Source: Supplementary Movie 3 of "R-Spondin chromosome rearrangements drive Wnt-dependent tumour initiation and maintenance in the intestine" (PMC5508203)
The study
The authors use doxycycline-inducible CRISPR/Cas9 in transgenic mice and in organoids to recreate two gene fusions found in colorectal cancer, Eif3e-Rspo2 and Ptprk-Rspo3, and test what they do to intestinal epithelium.

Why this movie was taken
It is one of a set of four, dox-naive ("WT") or dox-treated P-Rspo3 organoids, each in ENR medium (EGF, Noggin, R-spondin1) or EN medium (no R-spondin1). By caption and file order, this one is dox-treated P-Rspo3 mouse small-intestinal organoids in ENR. They had been selected without RSPO1 for 2 weeks before imaging. Single grey transmitted-light panel; no fluorescent marker is described. Organoids sit in Matrigel in a Nikon Biostation (37 °C, 5% CO2). Imaging starts 24 h after plating, one image per hour over 72 h (72 frames). No clock or scale bar is visible in the frames supplied, and no scale is stated for the movie.

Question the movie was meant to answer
How do the size and shape of organoids carrying the P-Rspo3 rearrangement change over three days in medium with R-spondin1, for comparison with dox-naive organoids and with medium lacking it?

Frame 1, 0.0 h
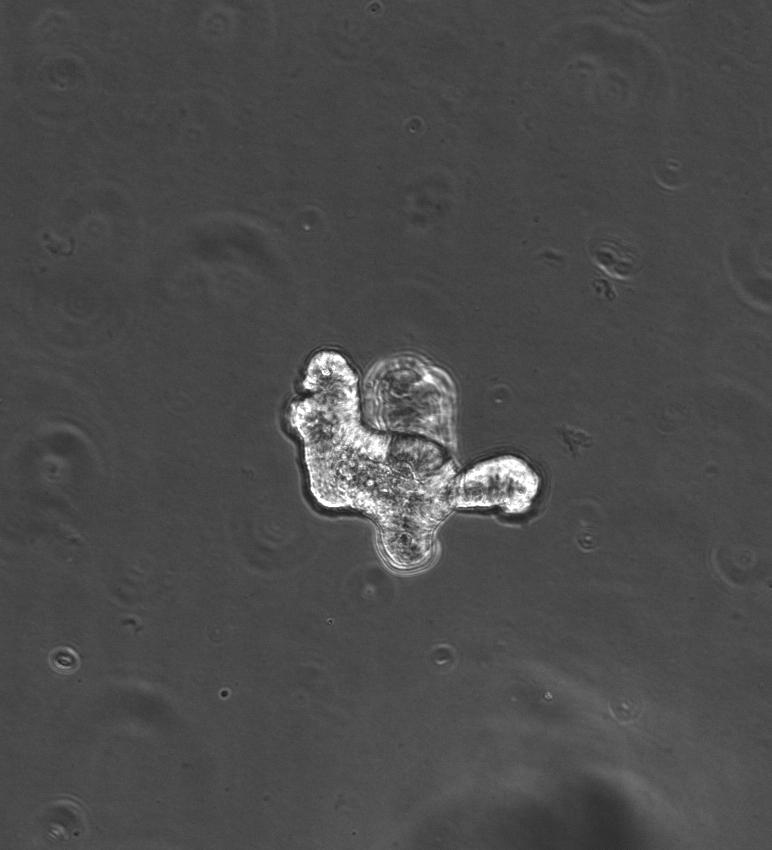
This organoid is a closed sheet of mouse small-intestinal epithelium growing in Matrigel, with its apical side facing an internal lumen. In such cultures, crypt-like buds normally house Lgr5+ stem cells and Paneth cells. Their daughters divide, move into the villus-like central body, differentiate and are shed into the lumen. Wnt signalling sustains the stem cells, and R-spondin amplifies it by binding LGR receptors and clearing RNF43/ZNRF3, which otherwise remove Frizzled from the membrane. The Ptprk-Rspo3 fusion should place Rspo3 under the Ptprk promoter, so the epithelium makes its own R-spondin. Survival through two weeks without RSPO1 fits that, although this movie cannot show the fusion or Wnt activity. Here RSPO1 is supplied as well, so the test is how the epithelium grows with both sources.

One day after plating, the organoid is already branched and looks viable. Several blunt buds leave a common body, one joined by a narrow neck and another ending in two lobes, possibly a crypt beginning to split. The bud walls are thick, smooth-edged and faintly striated across their width, as expected of columnar cells. The granular centre probably holds some shed cells, but overlapping tissue could look similar. One blurred, domed bud lies at another depth.

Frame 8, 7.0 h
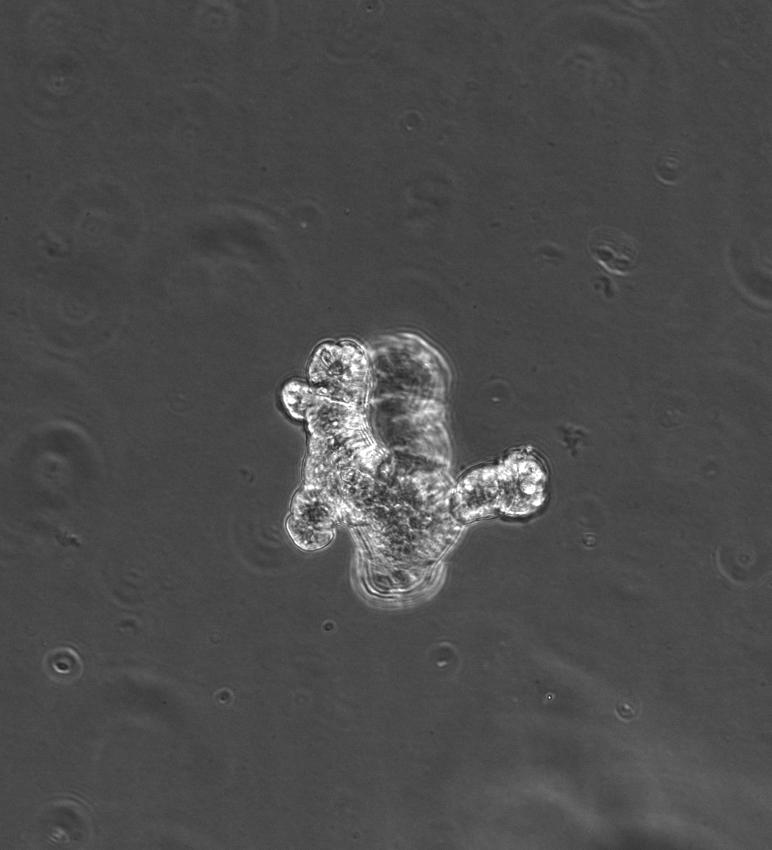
The epithelium is growing fast while adding and sharpening crypt-like buds: its projected outline has enlarged by roughly a quarter in seven hours. A smooth corner of the central body bulged out by about 4 h and is now a rounded bud with a pinched base. The two lobes noted earlier are divided by a deeper cleft, the smaller one now a distinct knob, which supports crypt fission or a side bud. The long necked bud has gained a waist behind its rounded tip, and the deeper bud looks longer and furrowed.

Dividing cells could supply much of that area, since crypt cells do not divide in step, although flattening or lumen swelling could add to it. Division alone does not explain why the sheet folds where it does. In other intestinal organoids and in mouse intestine, apical constriction in the crypt and basally constricted hinge cells at its boundary bend the sheet (PMC7644937). The opposite bud instead broadened and now opens widely into the body, perhaps through lumen swelling, though tilt or focus could contribute. Growth with both R-spondin sources is therefore still patterned into buds, without obvious widespread cell loss.

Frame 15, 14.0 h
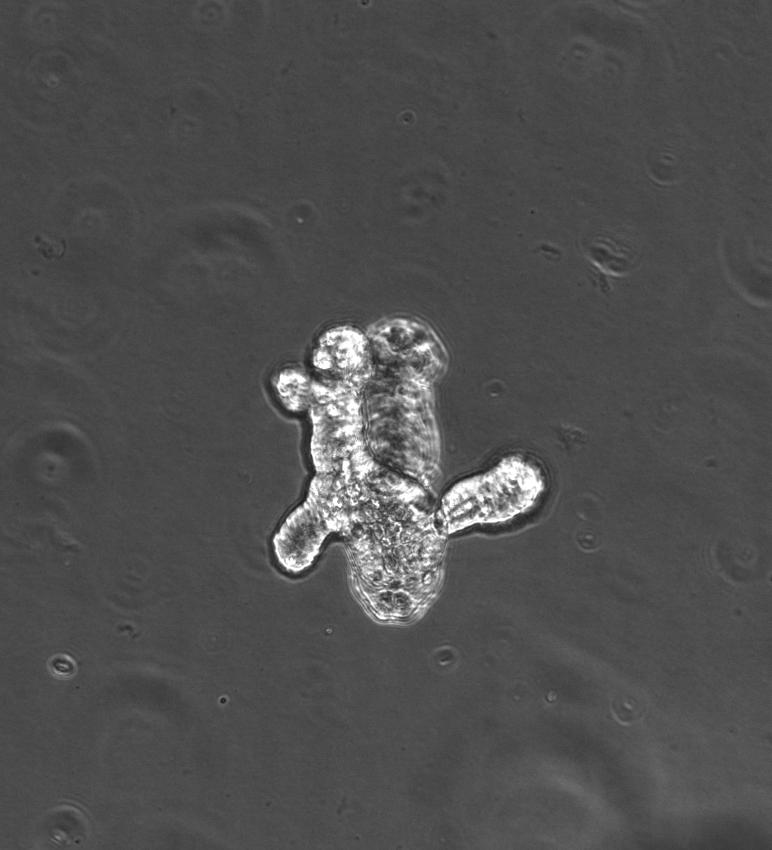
The epithelium is now lengthening the crypt-like buds it has already set up rather than starting obvious new ones. The youngest bud, a short round bulge at 7 h, extended steadily into a blunt finger with parallel walls. That suggests dividing cells are being added along the bud, probably with cell rearrangement, since it lengthened without widening much; neither process is resolved here. On the forked branch, the terminal bud and side knob stand further apart on a slimmer stalk, so the split has persisted, but the knob has barely enlarged.

The waist I noted on the long necked bud smoothed out within about an hour, leaving a club shape, so it was a passing deformation, not a second constriction. The broad opposite bud now tapers and reaches slightly further out, which weakens the idea of sustained lumen swelling. The deep bud's apparent sharpening may be focus. Growth remains budded, not cystic, with no obvious breakdown.

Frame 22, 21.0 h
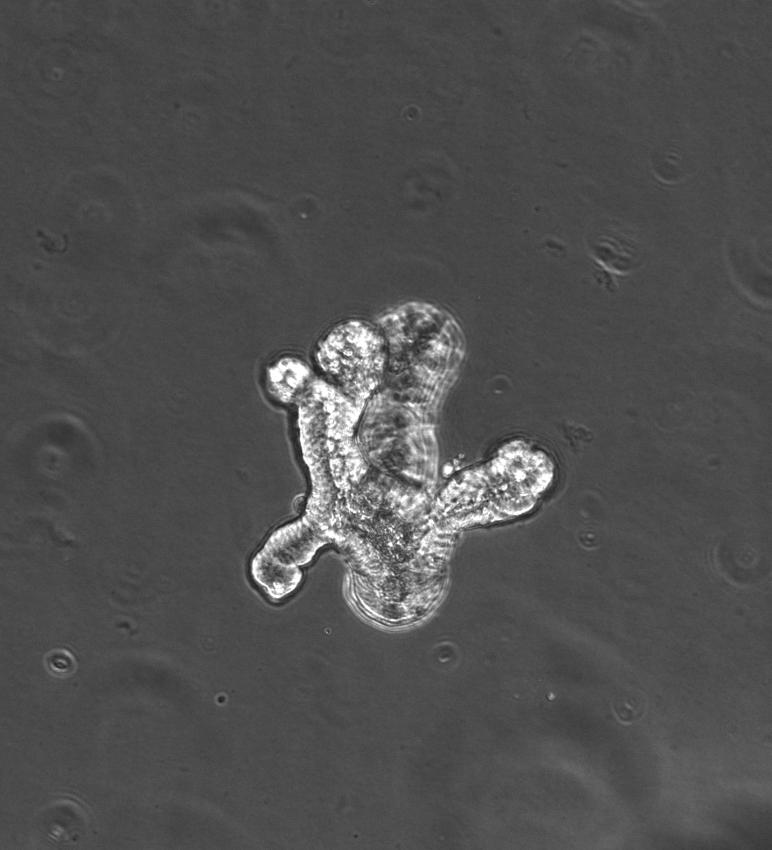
The organoid is remodelling its existing crypt-like buds, with new shape forming at their ends. On the forked branch, the cleft has widened and the terminal bud now has its own short neck. The side knob, nearly static until 14 h, has widened by about a third into a rounded lobe with a small central spot, probably its lumen. The two tips now look like separate domains on a shared, slimmer stalk, which strengthens the case for fission or side budding, though stem-cell positions are unseen. The youngest bud kept lengthening, then between 20 and 21 h acquired a notch behind a rounded tip. Local constriction or bending could do this that fast; division could not. After the earlier passing waist, it needs to persist to count.

The long bud's pinched neck broadened from about 18 h and now opens widely into the body, perhaps as neck tension relaxed, although rotation could add to this. Small round bodies appeared outside its base then, probably a few extruded cells or fragments. The opposite bud has rounded again, so its taper at 14 h was temporary and does not argue against lumen swelling.

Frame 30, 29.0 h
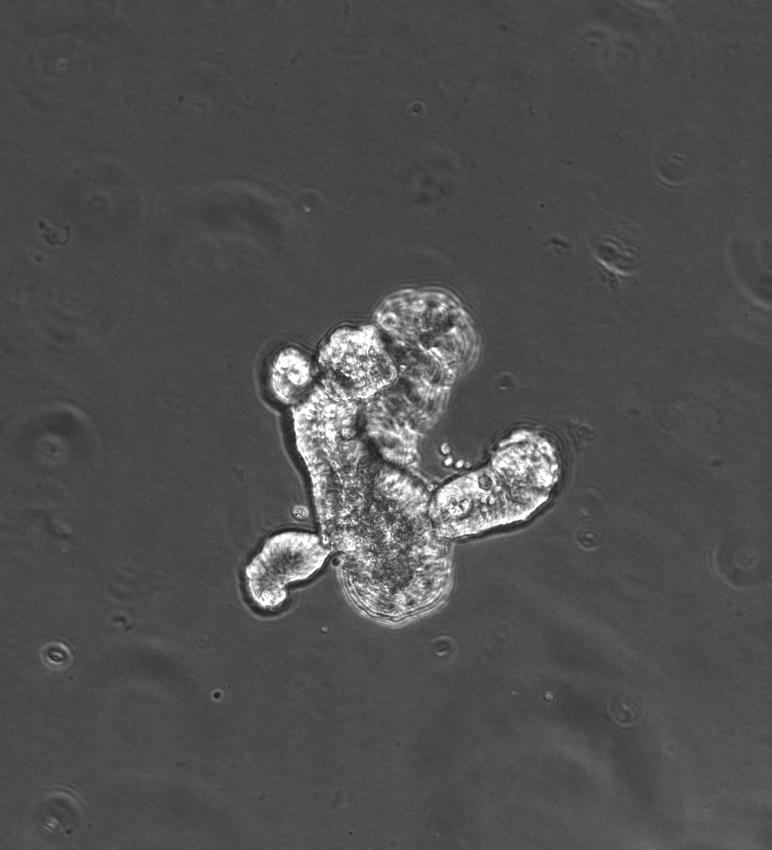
The organoid is pinching off its youngest bud at the base while its other junctions keep shifting. That bud lost its 21 h notch by 22 h, then narrowed at the base and swelled into a flask. By 28 to 29 h it has a pinched neck and is bent again on the same side, perhaps because one weak spot keeps folding. The long bud has a rounded base with a sharp border against the body, so its wide opening at 21 h was temporary.

The smooth dome at the root of the deep bud crumpled between 22 and 25 h, and from about 26 h a cleft opened between it and the body as the bud's root drew away from the long bud. Fluid loss from the lumen could explain both: in other intestinal organoids, enterocyte-driven lumen shrinkage helps crypts fold (PMC11999871). Rotation or a small leak could contribute. The terminal bud of the forked branch widened and lost its neck; at 24 and 26 h it showed a pale ring of wall around a granular centre, as expected of a hollow bud seen end-on. It has probably tilted toward us, so its neck is weaker evidence for fission than I suggested. The few round bodies outside have not become widespread shedding.

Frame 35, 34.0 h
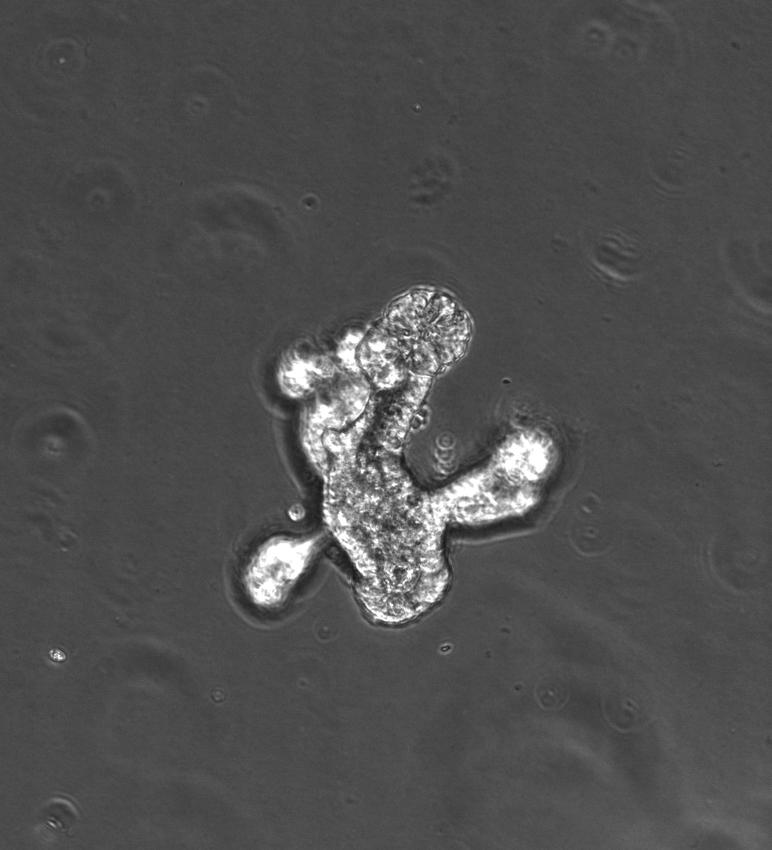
The epithelium is still reshaping its existing crypt-like buds, and the deep bud now shows its cell arrangement. At 34 h the focal plane shifted, so its sudden sharpness and the blurring of the other buds are not growth. Its rounded tip contains wedge-shaped cells radiating around a very narrow centre, with a smaller lobe beside it and a slimmer stalk running into the body. Narrow apices facing a small lumen fit the apical constriction expected in a crypt, though Paneth and stem cells cannot be identified.

Before that shift, the youngest bud straightened by 30 h and became a compact, angular flask by 32 to 33 h while keeping its narrow neck. Its bend was therefore temporary, while the neck has lasted since about 26 h. The sharp base of the long bud disappeared by 30 h, so that border was short-lived. Between 31 and 32 h the forked branch's stalk bulged, leaving a step against the body, probably by local contraction or buckling. The organoid remains budded, without clear breakdown.

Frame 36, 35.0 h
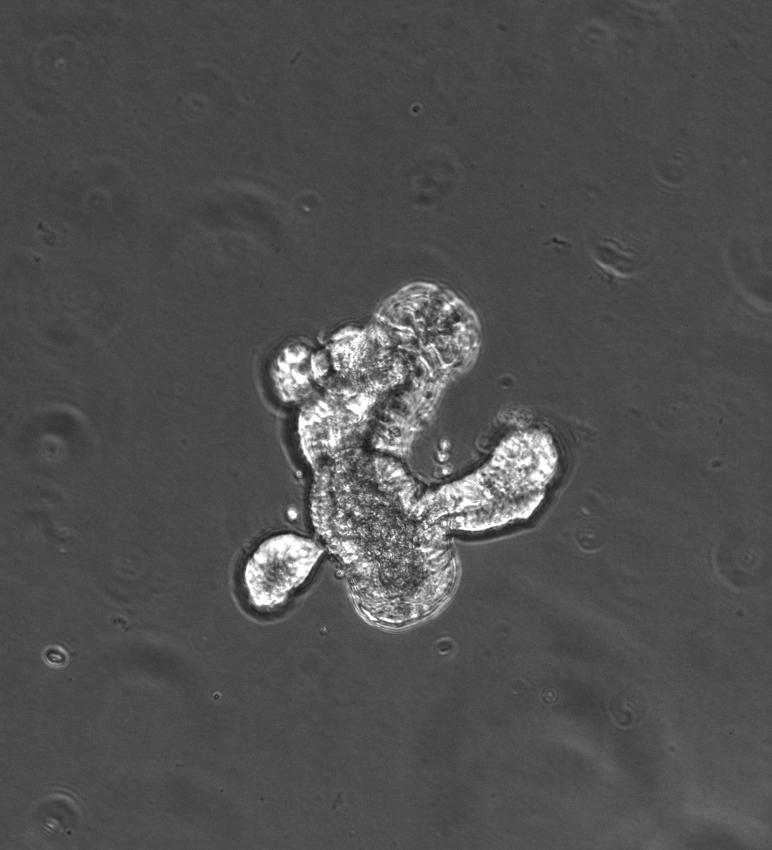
The epithelium has not visibly changed shape in this hour; the focal plane has moved back to where it was before 34 h. The central body's flank and the broad domed bud at its end have nearly the same outline as at 33 h, so their fuller look compared with 34 h is optical and says nothing about fluid entering the lumen. The youngest bud's neck looks shorter for the same reason, and its constriction persists.

In this plane the body's granular interior forms a continuous dark area bordered by a paler wall, probably the lumen with shed cells inside a columnar sheet. That interior has darkened gradually since about 20 h, which would fit shed cells collecting there, although a thicker organoid would also look darker. The deep bud keeps its rounded tip, with elongated cells visible at its base, so it remains a columnar epithelium; its side lobe has dropped out of this plane. Loose bodies have not obviously multiplied.

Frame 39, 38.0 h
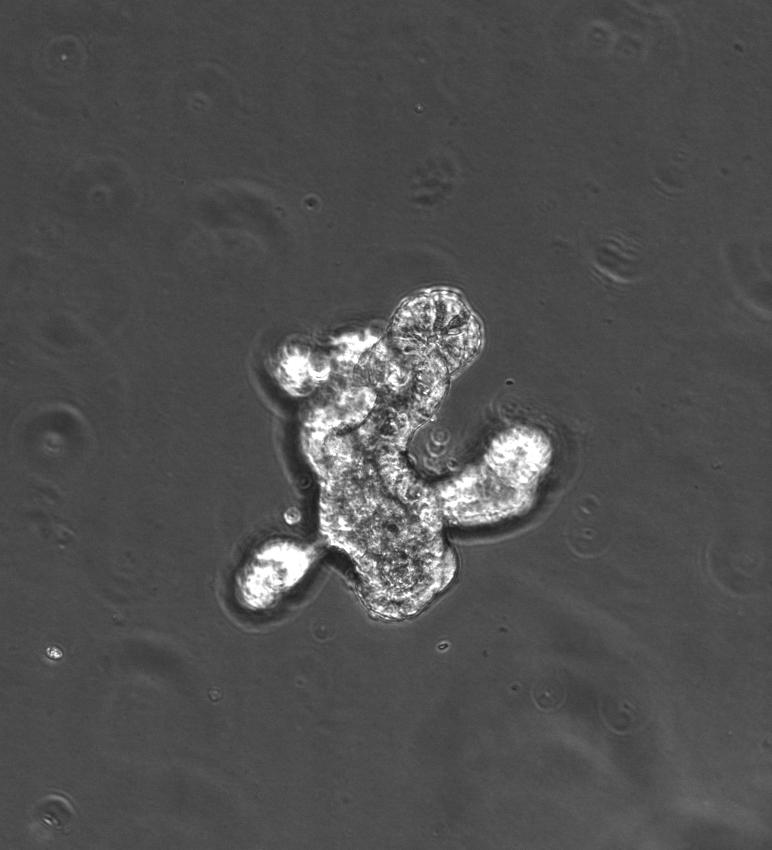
The epithelium keeps its crypt-like architecture, and its deep bud again shows how the cells are packed. Focus returned to that bud's plane between 36 and 37 h, so the body's narrower, more angular outline and the youngest bud's longer-looking neck are not deflation or stretching.

The deep bud's tip is a near-complete rosette of wedge-shaped cells converging on a tiny centre, as at 34 h, so this crypt-like packing has lasted four hours. Its side lobe reappears in the same plane, so it is probably a real lobe, although overlap with the forked branch remains possible.

The long bud has a rounded tip set apart from a broader shoulder. The same division showed at 34 h in this plane and as an oblique line at 35 to 36 h in the other, so it has lasted several hours and did not arise suddenly. It could be a shallow fold or an early partition along the bud; its earlier waist vanished, so persistence still has to be shown.

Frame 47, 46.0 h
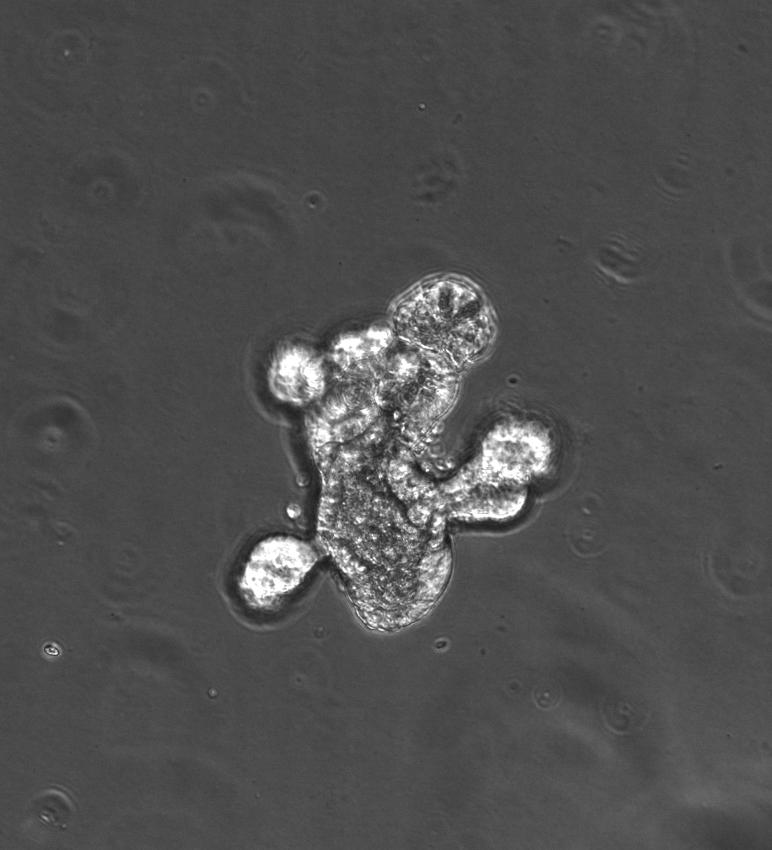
The epithelium is enlarging an established crypt-like bud and marking off its base. The deep bud's tip widened by somewhat under a tenth, mostly between 41 and 43 h, and reached further from the body. A crease crossed its base by 43 h and persists. Proliferation probably supplies cells, but the quick step suggests rounding, perhaps with constriction at the neck; tilt could add to it. Dark, wedge-shaped cells still radiate in the outer half, although the tight convergence has become a more granular centre. These could include Paneth cells, but darkness alone cannot identify them.

The long bud's tip and shoulder blurred together at 40 to 41 h, partly as focus drifted, and were distinct again by 44 h. By 46 h a sharp notch cuts between them, the first time the division has indented the outline deeply. It probably marks the same weak spot folding further. The youngest bud is fuller and its neck shorter, but still pinched.

The central body's granular interior is no darker than at 38 h, and there is no obvious epithelial breakdown.

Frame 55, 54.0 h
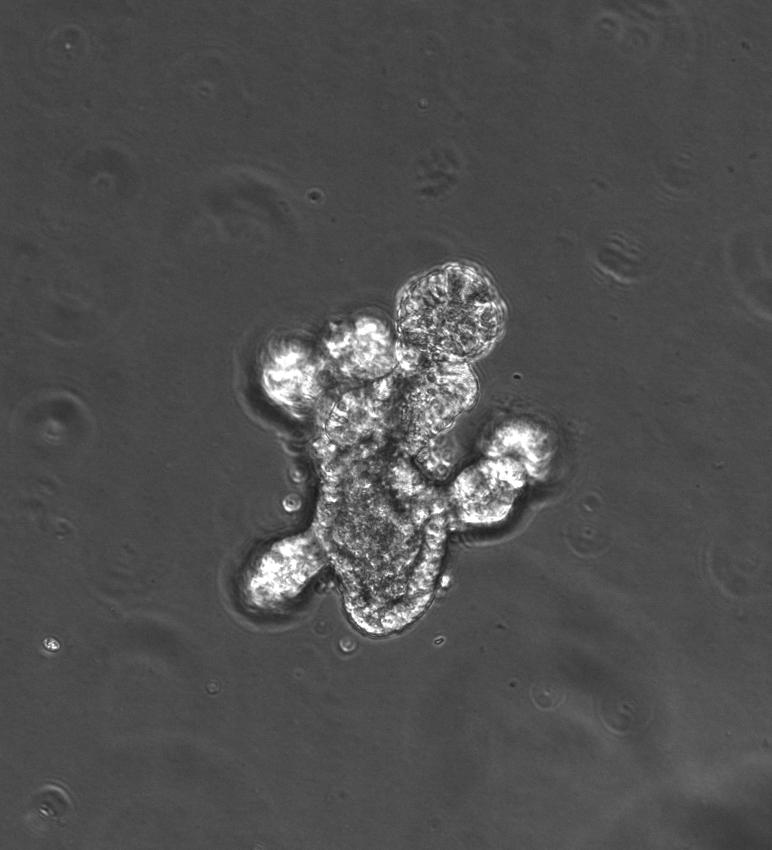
The epithelium is now subdividing its established crypt-like buds. The long bud's notch eased at 47 h, then deepened by 50 h into a cleft between two rounded lobes. It has lasted at least four hours, so it may be a real partition, by fission or by constriction along the stalk. On the forked branch, the terminal bud, which lies between the side knob and the deep bud, rose from a flattened mound into a nearly spherical lobe by 54 h. The side knob was already round and stayed so. The mound may have rounded up by contraction or simply tilted back into profile; proliferation is not resolved.

The deep bud has hardly widened, but its stalk now bulges beneath a sharper neck, and its wedge-shaped cells again encircle a small granular centre. The youngest bud's neck broadened, so it was less durable than it looked.

The broad opposite bud tapers again, with a thicker-looking wall around granular contents, perhaps from fluid loss, though focus could contribute. A few more loose bodies lie outside, one of them against the body's flank from about 52 h, without clear breakdown.

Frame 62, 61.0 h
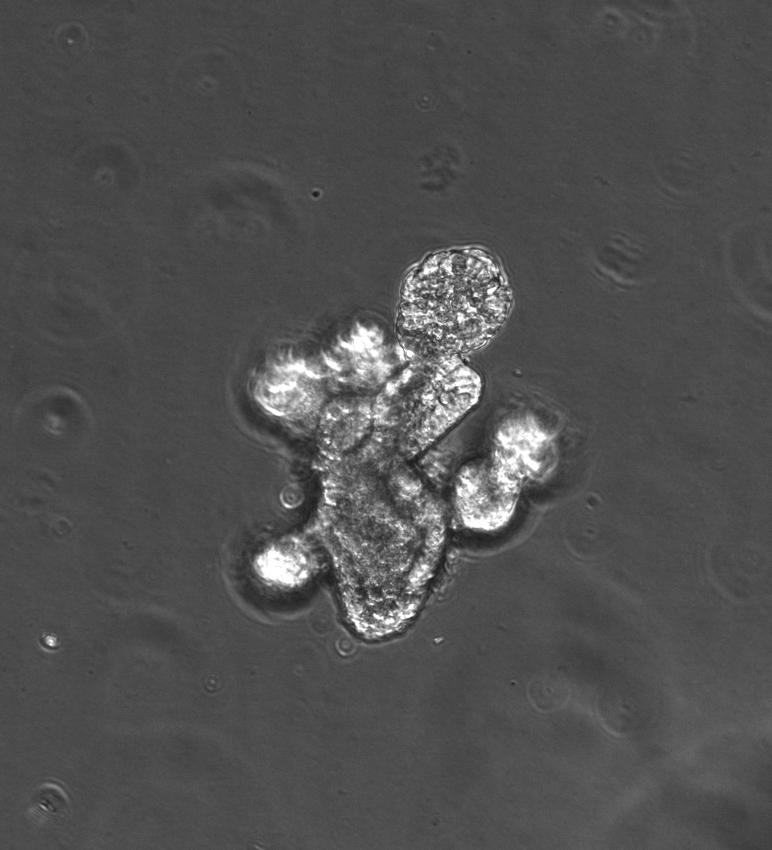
The epithelium is holding its crypt-like partitions while contracting and refolding the stalks between them. The deep bud's tip has grown only slightly since 54 h, but it sits a little further out on a sharp neck. Its wedge-shaped cells radiated through about 60 h, then gave way to granular texture at 61 h. One hour is too short for a crypt to lose its organisation without any change of outline, so a focus or tilt change is likelier than lost packing. Below it, the rounded stalk became angular by 59 h, with one straight flank and cells striping its wall crosswise. That suggests a columnar sheet under tension, perhaps from local contraction or a pull from its neighbours.

The long bud's cleft has now lasted about eleven hours or more, and its lobes have drawn apart around a waist, strengthening the case for a real partition. The youngest bud shortened into a rounder knob between 59 and 60 h and its neck narrowed again; contraction or tilting out of plane could do this. A short row of small round bodies now lines the central body's flank beside the long bud, where one lay at 54 h. These are probably extruded cells, a local increase in shedding rather than breakdown of the sheet.

